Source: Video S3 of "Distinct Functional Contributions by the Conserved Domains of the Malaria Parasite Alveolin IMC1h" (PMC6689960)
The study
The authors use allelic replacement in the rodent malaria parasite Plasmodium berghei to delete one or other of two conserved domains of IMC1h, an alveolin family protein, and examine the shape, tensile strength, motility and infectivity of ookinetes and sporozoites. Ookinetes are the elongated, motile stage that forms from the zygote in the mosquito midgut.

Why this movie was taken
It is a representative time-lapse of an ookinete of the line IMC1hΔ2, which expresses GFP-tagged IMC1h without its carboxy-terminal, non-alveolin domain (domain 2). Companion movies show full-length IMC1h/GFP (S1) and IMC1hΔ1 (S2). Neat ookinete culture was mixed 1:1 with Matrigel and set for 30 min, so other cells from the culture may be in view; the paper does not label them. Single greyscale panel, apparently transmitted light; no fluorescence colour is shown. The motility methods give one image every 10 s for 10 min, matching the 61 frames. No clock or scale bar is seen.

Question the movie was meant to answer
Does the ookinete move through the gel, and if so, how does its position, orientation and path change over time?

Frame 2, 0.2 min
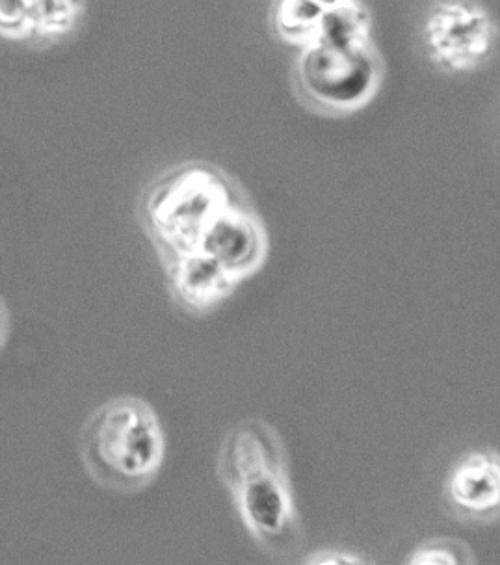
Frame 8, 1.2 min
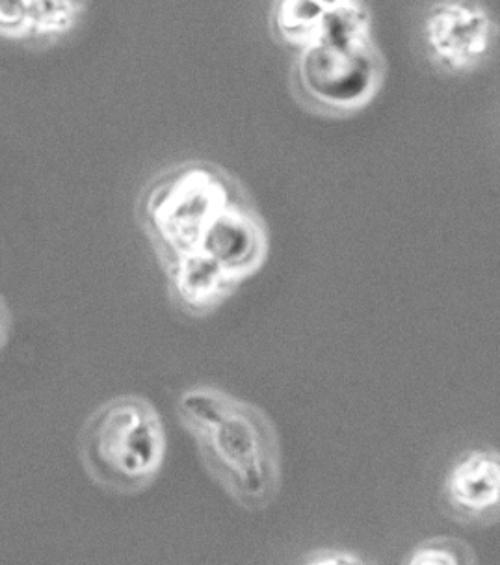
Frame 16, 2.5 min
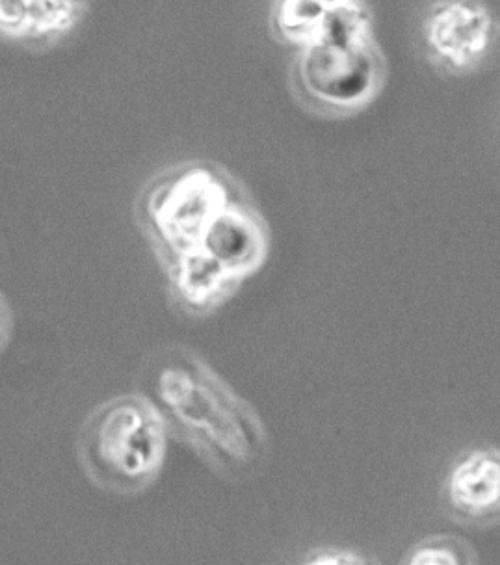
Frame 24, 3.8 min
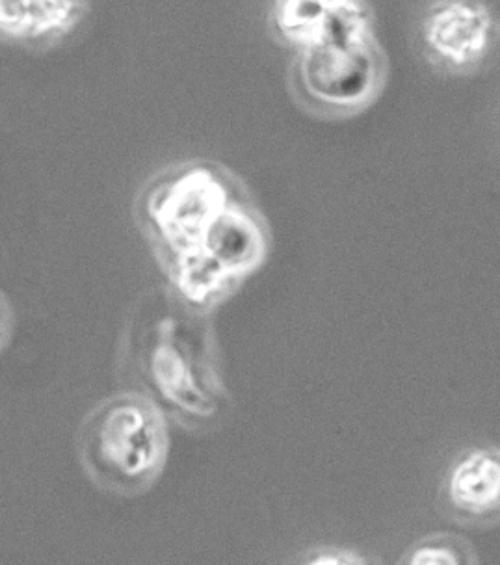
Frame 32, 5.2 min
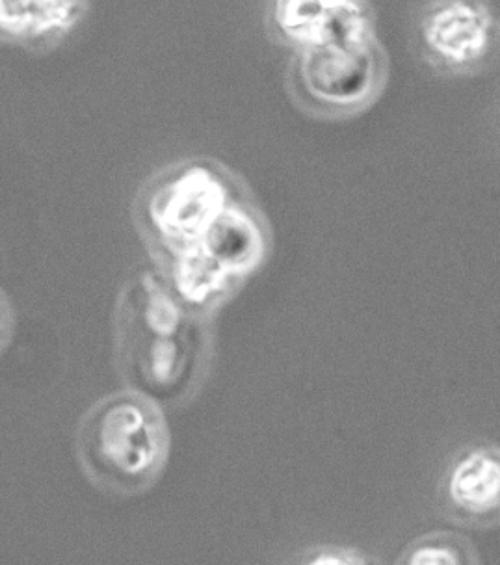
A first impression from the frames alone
Evenly spaced waists stay fixed in the gel while the body passes through them. Seen: a slim front extends and fills into a lobe, and the lobe behind the waist shrinks while the waist hardly moves against the surrounding cells. This repeats several times, with waists roughly 0.6 body length apart, and one waist (about 3.8-5.2 min) holds for about 80 s. Established: ookinetes lacking IMC1h show drastic constrictions, attributed to lost rigidity. Inference: the cortex may be soft and squeezed at a ring of strong adhesion. The background does not explain why the waists are regular and stationary, which suggests a repeating internal or adhesive rule more than random tight pores.

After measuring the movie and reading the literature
A malaria parasite slips through gel-fixed waists
One mutant malaria ookinete crawling through gel is pinched at several spots, at least three of which stay almost still while its body slides through, behaviour already described for its relative Toxoplasma and, according to that paper, reported earlier for ookinetes in the mosquito gut.

What cannot be tested comes first: this transmitted-light movie of one cell carries no label for adhesin or actin and no beads, so the cause of the waists is open. My attempt to see neighbours pulled inward failed as focus changed.

What is seen is clearer. The IMC1h-delta2 ookinete pushes a narrow front forward, which swells into a lobe while the lobe behind empties through a waist. I straightened each frame along a path fixed in the image. Of eight waists, three are nearly fixed. The best, frames 24-33, has slope -0.56 px per frame while the tail advances 5.9; the rear lobe shrinks from 43 to 22 px as the front lobe grows from 18 to 41, and the result survives four thresholds. The waist of frames 34-43 behaves alike, and that of frames 10-17 has slope -0.54 with more scatter. Two early waists creep forward at 1.2 and 1.7 px per frame. Two beside the cluster gave no measurement. The last neck, after the stated range, moves forward (by eye).

Even spacing is not supported: gaps run from 37 to 76 px, CV 0.23, and two waists can coexist.

Neither companion movie repeats it. The full-length cell shows no clear waist. The delta1 cell's neck travels with its rear, 30 against 33 px, so the comparison can tell a carried neck from a gel-fixed one. With one cell per line, nothing follows about genotype.

I favour an attachment ring through which a softened cell is drawn, at about even odds. Passive gel pores are the serious rival: irregular spacing, coexisting waists and creep fit them. Projection does not explain the main waist, pinched on both sides in a straight cell.

The source paper reports bulging shape and slower, straighter movement, and Figure 2A shows a necked delta2 still, but I found nothing on gel-fixed waists in its three figures or the passages read. The phenomenon is known: Toxoplasma moves through stationary, force-generating constrictions, and that paper says stationary constrictions were reported for ookinetes in the mosquito gut. IMC1h-null ookinetes constrict drastically in Matrigel. What is left as new is one more setting, in one cell; the regular rule that would have made it novel is not supported.

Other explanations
1. Passive pores or stiff spots squeeze a soft cell. For: gives fixed waists; irregular spacing (CV 0.23), coexisting waists and slight creep in a yielding gel all fit; another group proposed pores for Toxoplasma. Against: rejected for Toxoplasma by force maps; here waists arise repeatedly just behind the tip. No visible gel structure to test. About 0.38.
2. Projection or focus: a bend seen end-on looks like a waist. For: focus changes in frames 16-24 and 50-53; some waists sit near turns of the path. Against: W4 is pinched on both sides in a straight cell (frames 27-31) and the lobes exchange width. About 0.05 for W4/W5; higher for W3, W6, W7.
3. Body-fixed neck of a misshapen mutant. Against: W4 slope -0.56 with tail +5.9 px/frame; the delta1 neck is such a case and the comparison detects it. About 0.02 for W4/W5; plausible for W8.
4. Squeezing between neighbours. W5-W7 lie against the cluster and it may contribute; W1-W2 lie in open gel, but those are the two that creep. About 0.05.

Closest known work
Nearest: PMC9839348 (opened by search words). Toxoplasma in Matrigel/fibrin: each constriction forms apically and stays stationary in the matrix as the parasite moves through, at least one per body length, with inward force; absent without MIC2 or MyoA. It states that annular constrictions stationary relative to the surroundings were already reported along Plasmodium ookinetes in the mosquito midgut (citing Freyvogel 1966; Zieler and Dvorak 2000; Vlachou 2004). Same: nearly fixed pinch, body passing through, repetition. Left as new: only the setting, one IMC1h-delta2 ookinete in Matrigel, with two waists at times.
PMC3402405 (opened by search words): IMC1h-null ookinetes in Matrigel show drastic shape changes and constrictions, ascribed to lost rigidity. Same stage, gene and gel; the passages read do not say whether constrictions are gel-fixed; its figure was not viewed.
PMC4286792 (opened by search words): IMC1h-null motion and shape in 3D; no constriction account in passages read.
PMC8033522 (opened by search words): ookinetes and sporozoites in elastic gels; no ookinete waist account in passages read.
PMC17232 (Zieler and Dvorak): tried, not available. PMC9436145: seen in search only.

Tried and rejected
A fixed-column W4 profile scattered at frames 23, 25 and 35, so path-straightened strips were used. An envelope tip/tail detector failed on background cells. Neighbour tracking for inward gel pulling was ruined by focus change and hit its +/-8 px limit. W6 and W8 automatic measures failed. S2 neck tracking is unreliable in frames 32-35 and about 39-47; only frames 50-56 are used. Regular spacing was tested on hand-placed waists and not supported.

